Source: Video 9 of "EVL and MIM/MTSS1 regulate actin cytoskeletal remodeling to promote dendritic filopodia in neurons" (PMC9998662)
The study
The authors film live primary mouse cortical neurons in culture and test how actin regulators, including the Ena/VASP protein EVL, contribute to dendritic filopodia, the actin-rich protrusions from dendrites that can precede synapses.

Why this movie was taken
To compare acute drug treatments in wild-type (WT) and EVL knockout (KO) neurons at day 11 in vitro. All cells express mRuby2-LifeAct, which labels F-actin (dark magenta to white as intensity rises). Nine panels: left column, WT dendrite; middle, EVL KO dendrite; right, WT dendrite growth cone, used to judge when each drug acts. Rows: top, 0.1% DMSO (control); middle, 100 µM CK-666 (Arp2/3 inhibitor); bottom, 50 µM blebbistatin (BLEB, myosin-II inhibitor). Drug or DMSO is added at 5 min; a yellow square marks the treatment period. TIRF imaging, one frame per 15 s, about 45 min; clock in each panel. Scale bars 10 µm.

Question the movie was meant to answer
Do the shape, length, movement or actin signal of the protrusions and growth cones change after each treatment, when, and does this differ between WT and EVL KO?

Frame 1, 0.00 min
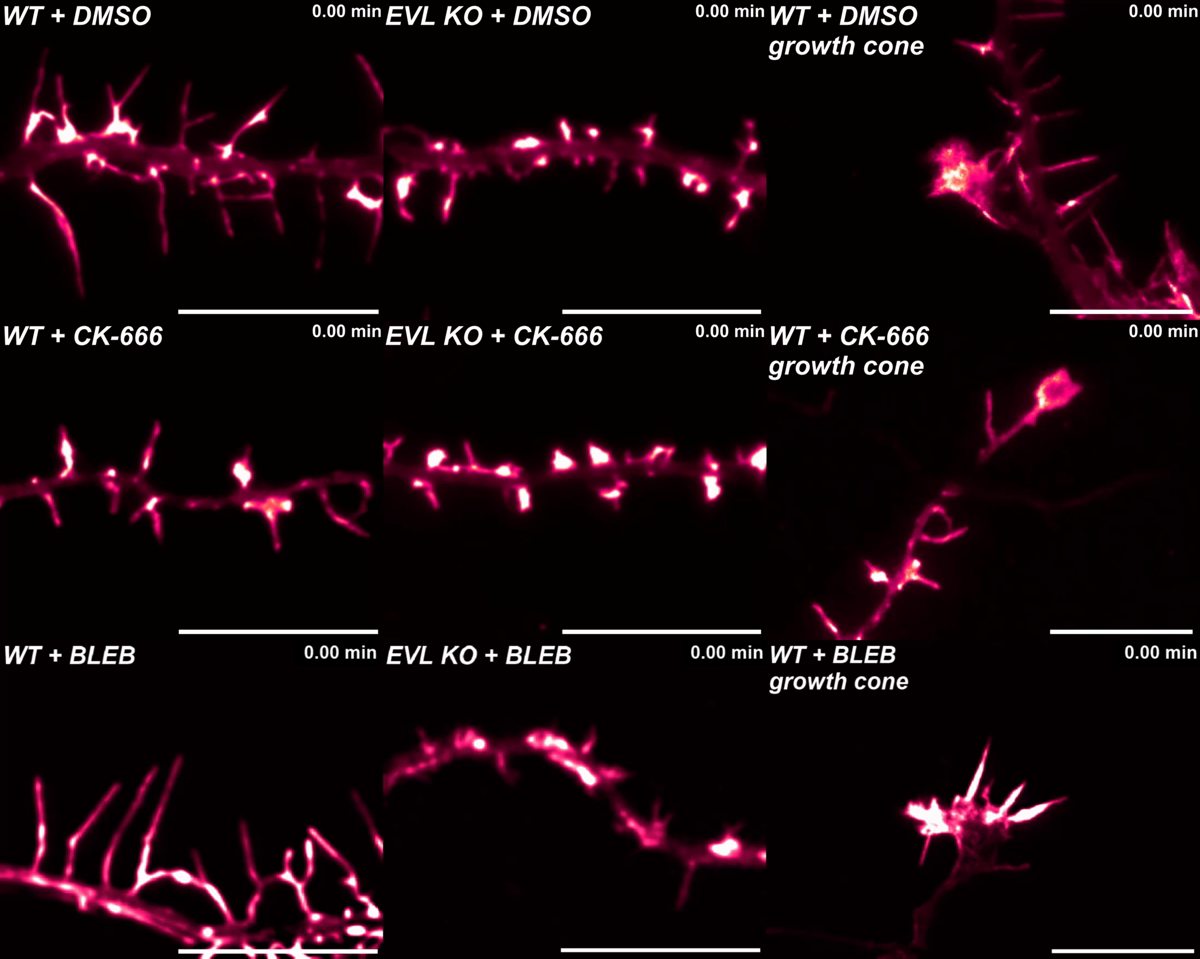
These cortical neurons extend filopodia from their dendrites, thin actin-filled protrusions that can contact axons and precede synapses. In other work, filopodia lengthen as actin adds to barbed ends at the tip, where Ena/VASP proteins such as EVL speed elongation and oppose capping, and they shorten as filaments disassemble or flow rearward. Arp2/3 builds branched networks that feed lamellipodia and spine heads, while myosin-II contracts actin and helps drive retrograde flow. The drugs will ask how far each activity sustains protrusions with and without EVL; the growth cones, rich in both networks, report when each drug acts.

All cells are still untreated, so any difference now is baseline. WT dendrites in the DMSO and blebbistatin panels carry slender filopodia several micrometres long, some with LifeAct-rich bases or branch points. EVL KO dendrites bear mostly short, stubby protrusions with dense F-actin clumps, as expected if filament elongation is poor and actin accumulates in compact, probably branched networks. The overlap is real, though: the KO dendrite awaiting blebbistatin already has one slender process of almost 3 µm, and the WT dendrite awaiting CK-666 has short, F-actin-rich protrusions. That WT dendrite also appears, at lower magnification, beside its growth cone in the CK-666 cone panel, so those two panels show one neuron. The growth cones differ too, from rounded, filopodia-poor cones to one with thick F-actin spikes, so each must serve as its own control.

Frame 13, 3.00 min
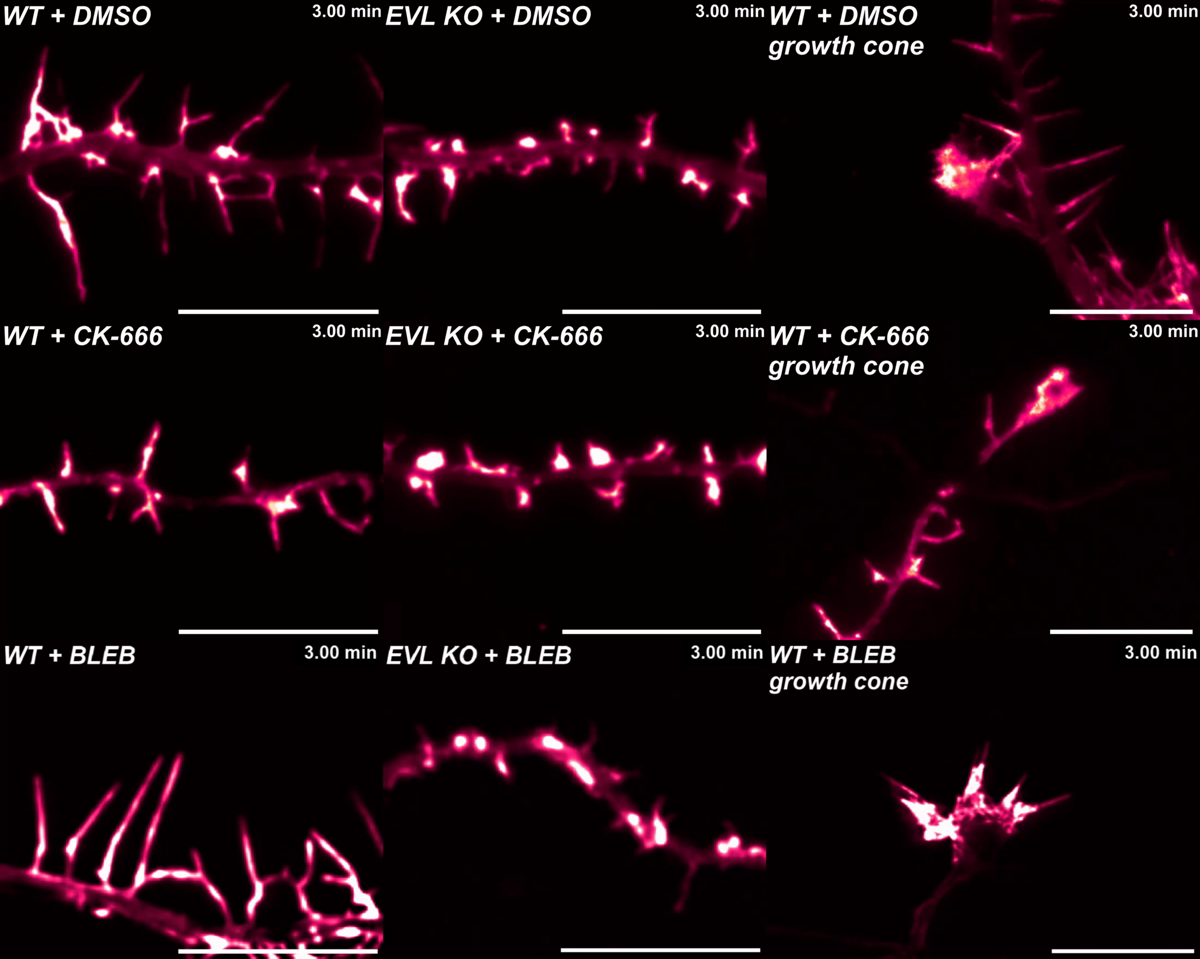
Before any drug arrives, these neurons are already turning over their actin quickly, so short-lived growth, retraction and actin pulses belong to the baseline. The clearest case is on the WT dendrite awaiting CK-666. One protrusion gathers F-actin at its base by 0.5 min, then extends about 2 µm to a blunt tip by 1 min, and by 3 min has shrunk to a short, dimmer stub. A burst of assembly probably pushed the tip out before disassembly or rearward flow won; Arp2/3 could have built the basal actin, but LifeAct cannot tell branched from bundled filaments.

The long filopodia of the other WT dendrites mostly hold their length while F-actin brightens and fades within them, so filament content and length can change separately. EVL KO protrusions also remodel, their clumps changing shape and intensity, but mostly stay short. That suggests loss of EVL limits elongation more than turnover. The growth cone awaiting blebbistatin reshapes its thick spikes, so later spike changes alone won't prove drug action.

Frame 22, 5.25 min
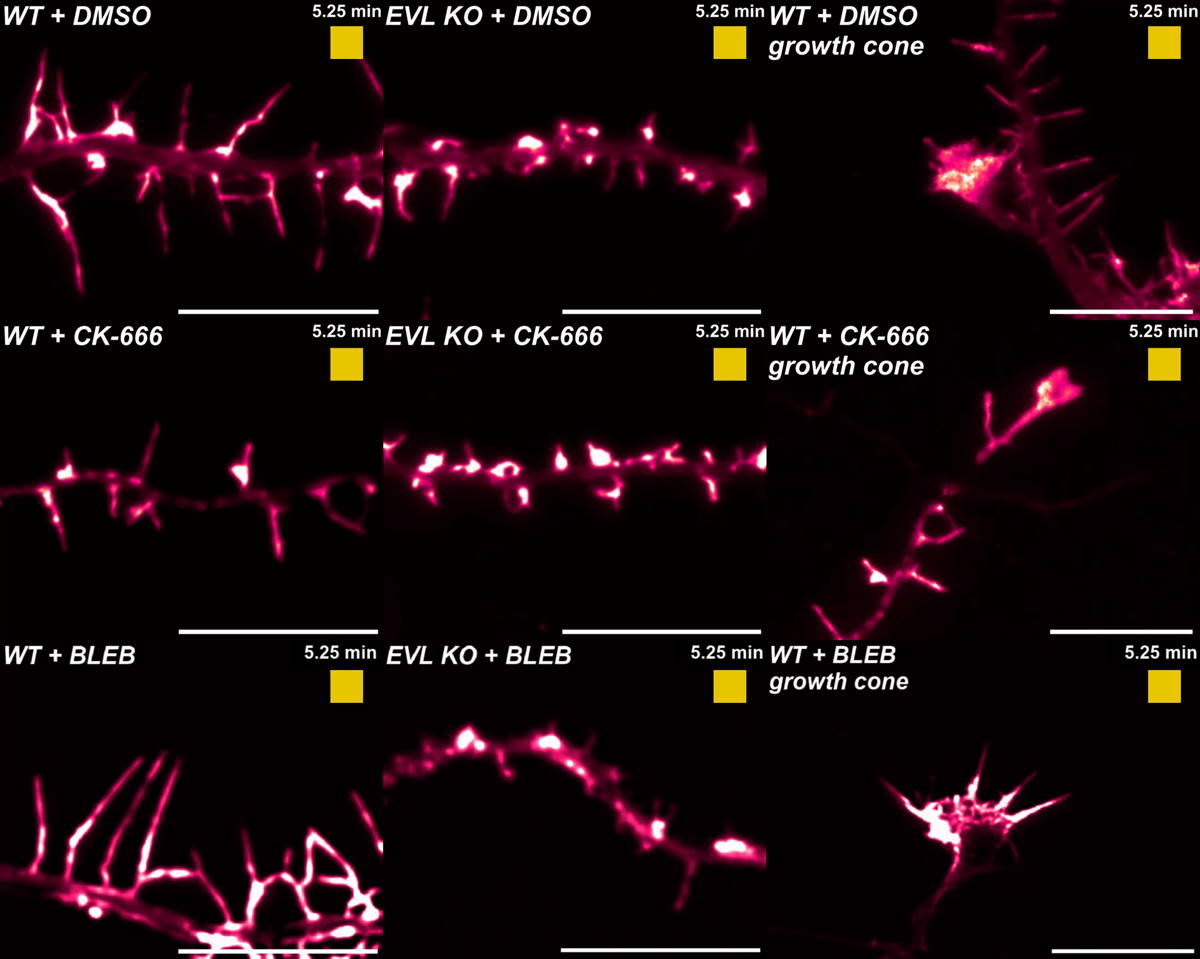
The neurons have had drug or DMSO for at most about 15 s, so most of these changes are still baseline turnover. In WT, that turnover includes real elongation. A filopodium on the blebbistatin-panel dendrite grows by nearly 2 µm, its tip approaching a neighbour's, and the DMSO dendrite sends up a slender filopodium near its F-actin-rich branched protrusion. Net barbed-end assembly probably outpaced rearward flow.

EVL KO dendrites mostly rearrange compact actin instead: in the blebbistatin panel two adjacent clumps merge and a bar-like one breaks up and fades. Ring-like F-actin appears in both the DMSO and CK-666 KO dendrites, so Arp2/3 inhibition need not explain it.

The WT CK-666 dendrite seems to lose over a third of its LifeAct signal in one 15 s step at 5.00 min, but the same dendrite in the cone panel stays almost equally bright, both absolutely and relative to the cone. That step is therefore a display or focus effect, not a loss of local F-actin. Likewise, the blebbistatin growth cone's spikes had already begun alternating between wedges and slender bundles, while the DMSO cone spreads without inhibitor. No drug response is yet separable.

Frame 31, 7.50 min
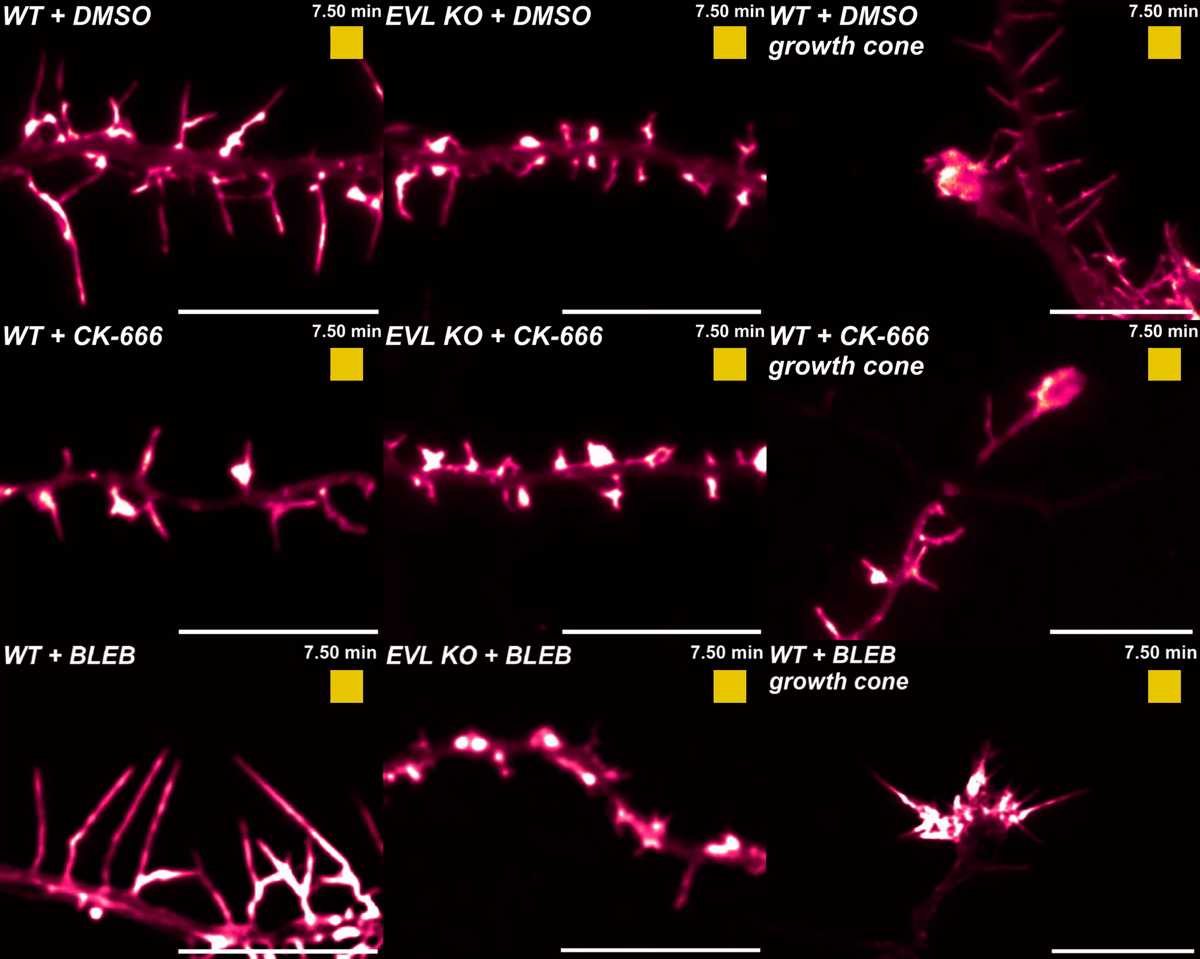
Blebbistatin-treated WT dendrites can still elongate filopodia rapidly, but so far the growth is local. From the apex of an inverted-V protrusion, one arm extends about 5 µm into a straight filopodium, fastest around 5.5-6 min and slower afterwards. Its strong F-actin base and dimmer tip fit a bundle tapering as barbed ends advance. Weaker myosin-driven rearward flow could help, but neighbouring long filopodia barely lengthen, so a local burst of assembly explains it equally well.

In CK-666, one WT filopodium collapses into an F-actin-rich stub by 6 min, then spreads and branches sideways. Nearby, ring-like actin becomes a cup, then a compact clump. Dense actin is therefore still assembling or being gathered; Arp2/3 may not be fully blocked, or existing filaments are being rearranged. EVL KO protrusions stay short in all conditions.

The DMSO growth cone rounds up, showing that contraction needs no inhibitor. The blebbistatin cone loses its open central mesh to clumps while its outer spikes thin, a possible early drug effect but not yet beyond its baseline remodelling.

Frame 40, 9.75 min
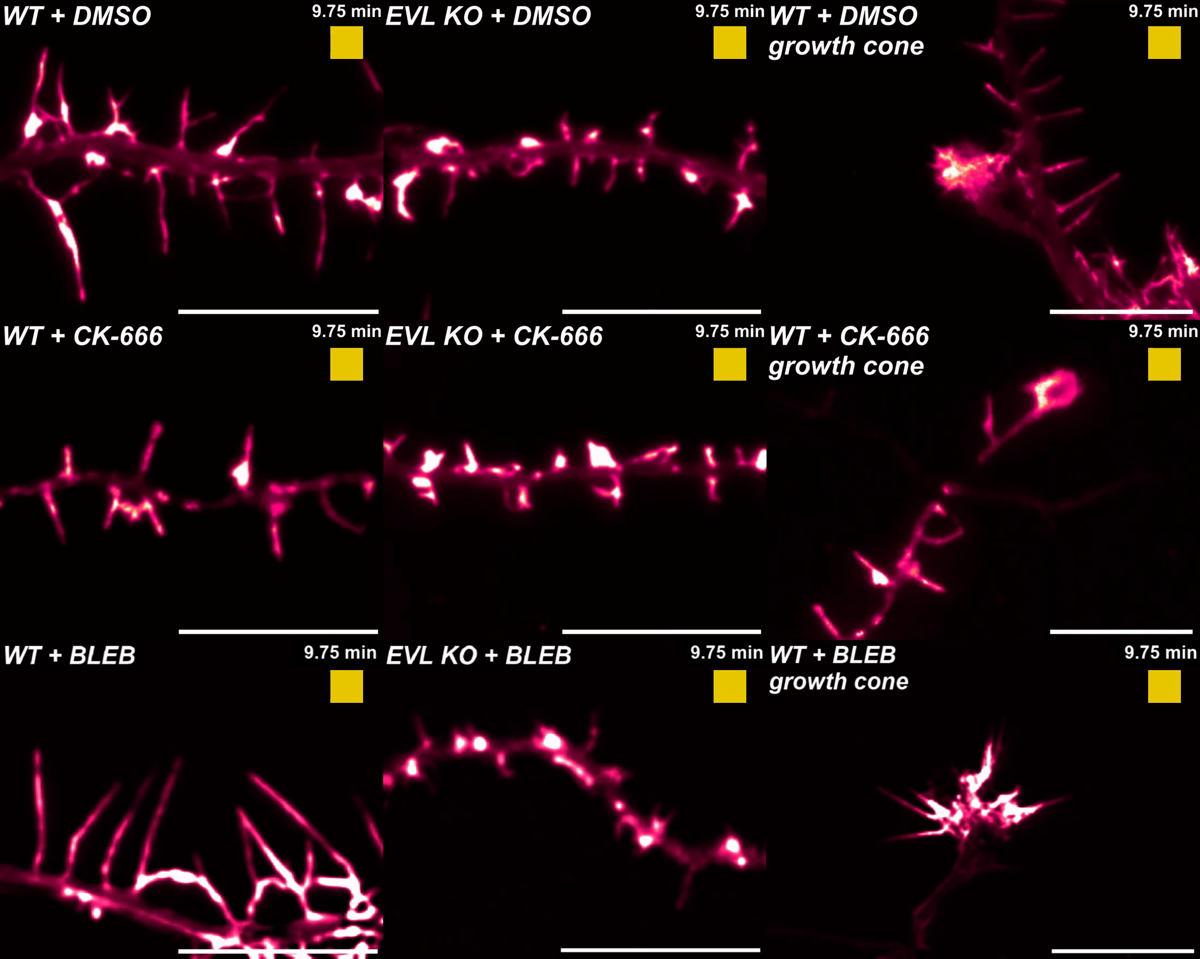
Almost five minutes of CK-666 has not yet shifted the WT dendrite from compact to slender actin. One basal clump disperses by 8 min but returns as a weaker, scalloped patch, and another disappears around a persisting filopodium. A third protrusion keeps a bright base while its tip briefly lengthens by over 1 µm at 9.5 min. Dense F-actin still occupies about as much of the dendrite as before treatment, so this is turnover rather than conversion of networks into bundles. The CK-666 KO dendrite keeps its dense clumps, with no comparable outgrowth. The CK-666 growth cone has a dim centre inside an F-actin rim, but it already formed such rings at 3-4.5 min, untreated, so its hollowing belongs to its baseline.

Blebbistatin has not lengthened WT filopodia generally: several shorten by about 1 µm, while the inverted-V protrusion becomes an F-actin-rich arch. Its EVL KO counterpart shows a few short, thin protrusions. The blebbistatin cone replaces rear clumps with radial bundles by 9.75 min, perhaps from reduced contraction, though earlier reshaping looked similar. The DMSO cone spreads again, so its rounding was reversible.

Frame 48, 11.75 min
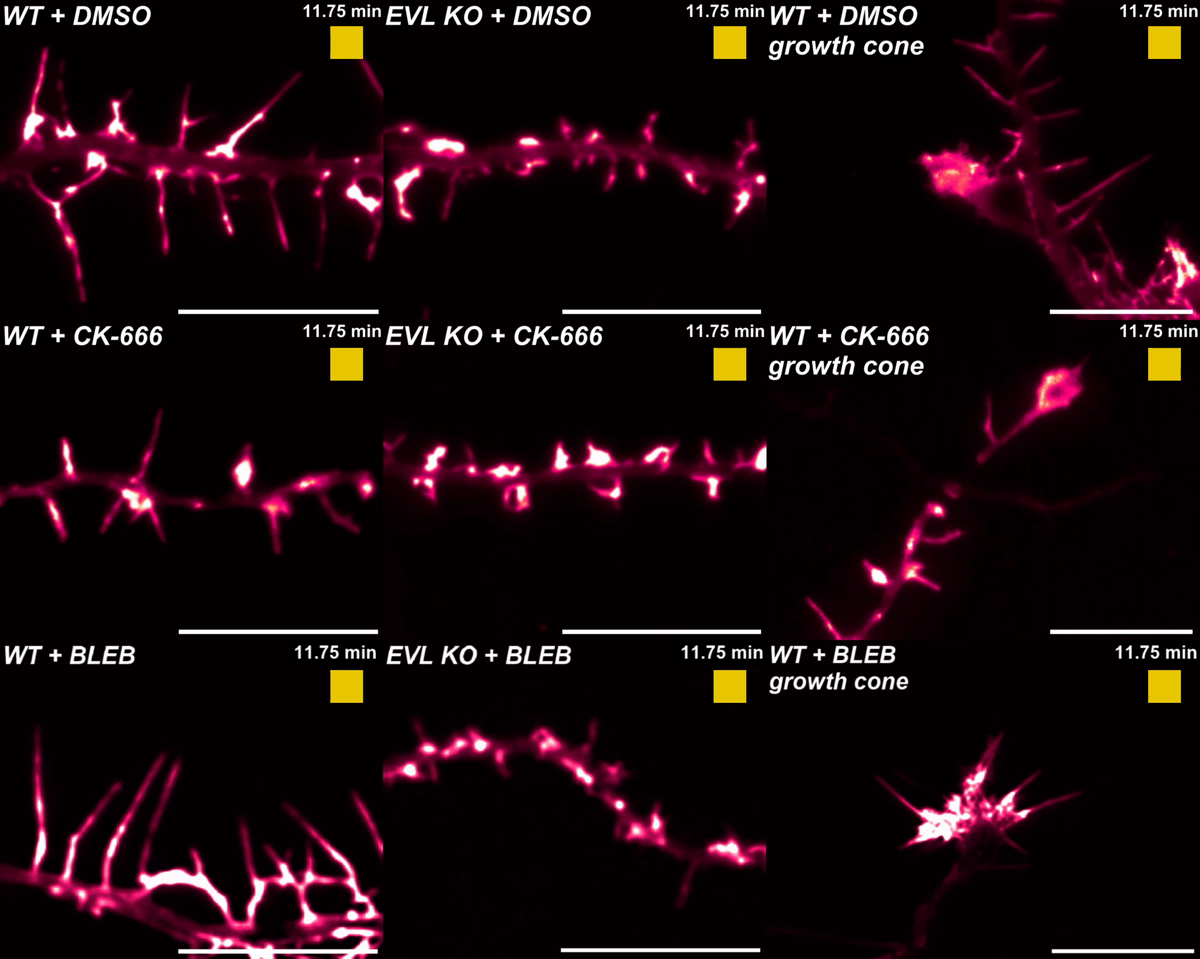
Almost seven minutes into treatment, CK-666 has not stopped the WT dendrite from gathering dense F-actin. The scalloped patch condenses into a strong basal clump by 10.5-11 min, and a neighbouring filopodium's base flares around 10.5 min; both then weaken while their slender protrusions persist. Residual Arp2/3 activity or bundling of existing filaments could explain these pulses; in purified systems CK-666 blocks branching by ArpC1A-containing but not ArpC1B-containing complexes (PMC11316031). EVL KO clumps under CK-666 reorganize, some into small loops, without long outgrowth.

Blebbistatin-treated WT filopodia diverge: two to the left grow about 1 µm, while a long one beside the arch retracts about 2 µm, so filopodia can still shorten, perhaps by disassembly or residual flow. DMSO filopodia manage almost 3 µm of growth.

The blebbistatin cone's radial bundles peak at 10-10.5 min, then give way to a lopsided clump with thin spikes, so that bundling was transient. The CK-666 cone partly refills its dim centre and becomes angular, probably as bundles push out its corners.

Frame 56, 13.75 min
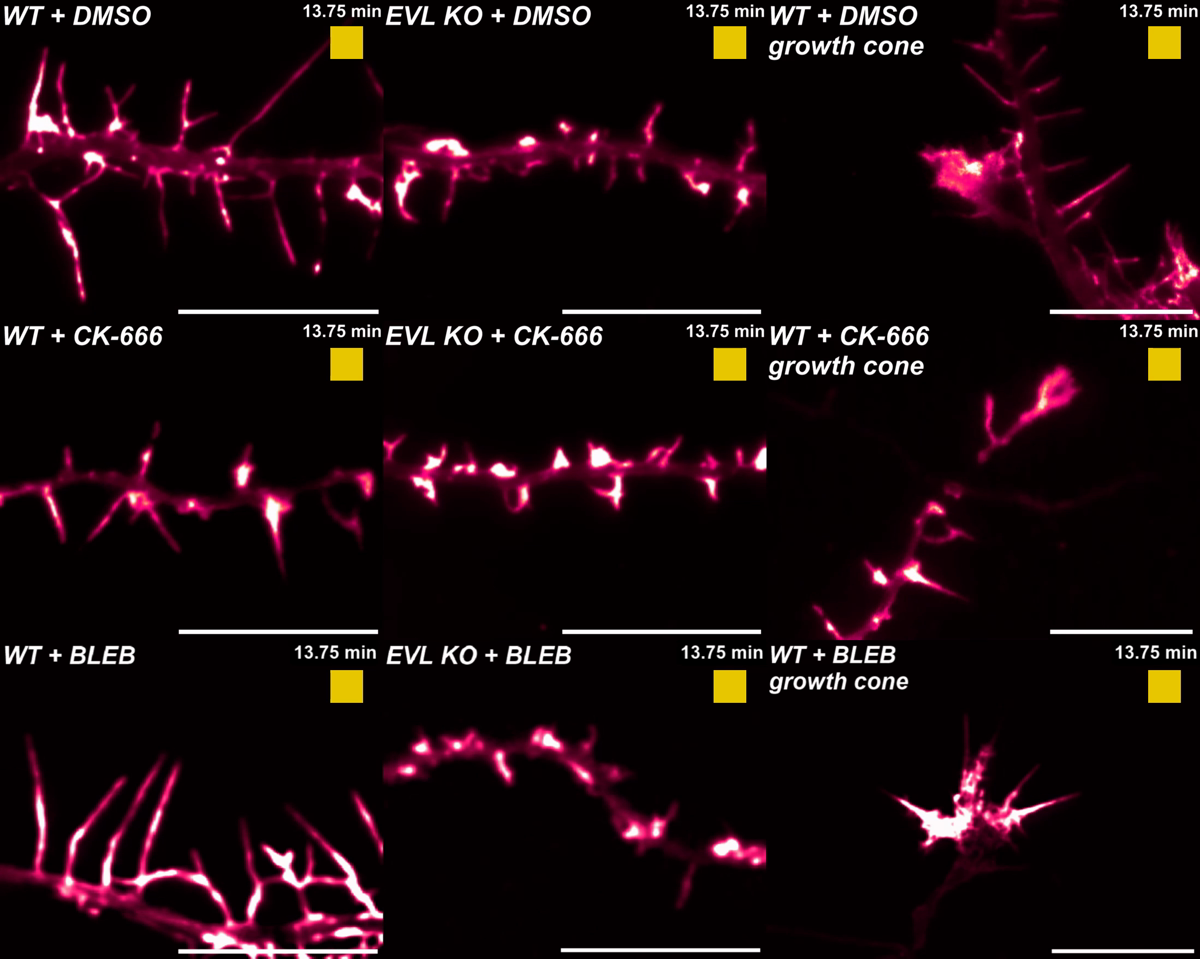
Filopodial elongation does not require the inhibitors: the DMSO-treated WT dendrite grows one by more than 2 µm, while the dense F-actin at its base fades to a thin shaft. Stored actin may feed the growing bundle, though base loss and tip assembly could be independent.

In CK-666, a WT protrusion does the reverse. Its base fills with F-actin as it extends about 2 µm, mostly by 13 min, then it begins to shorten. Neighbours shrink, so this is a local pulse. EVL KO clumps reshape without comparable outgrowth in any condition.

In blebbistatin, a long WT filopodium kinks sharply by 12.5 min and is straight again by 13.5 min. Its bundle probably buckled or was locally weakened, then recovered. The thick arch also thins as F-actin condenses on a nearby branch.

The CK-666 growth cone narrows to a club while the DMSO cone spreads, possibly reflecting poorer branched assembly. The blebbistatin cone re-forms radial bundles around 13 min, then keeps fewer tapered spikes, so its bundling recurs.

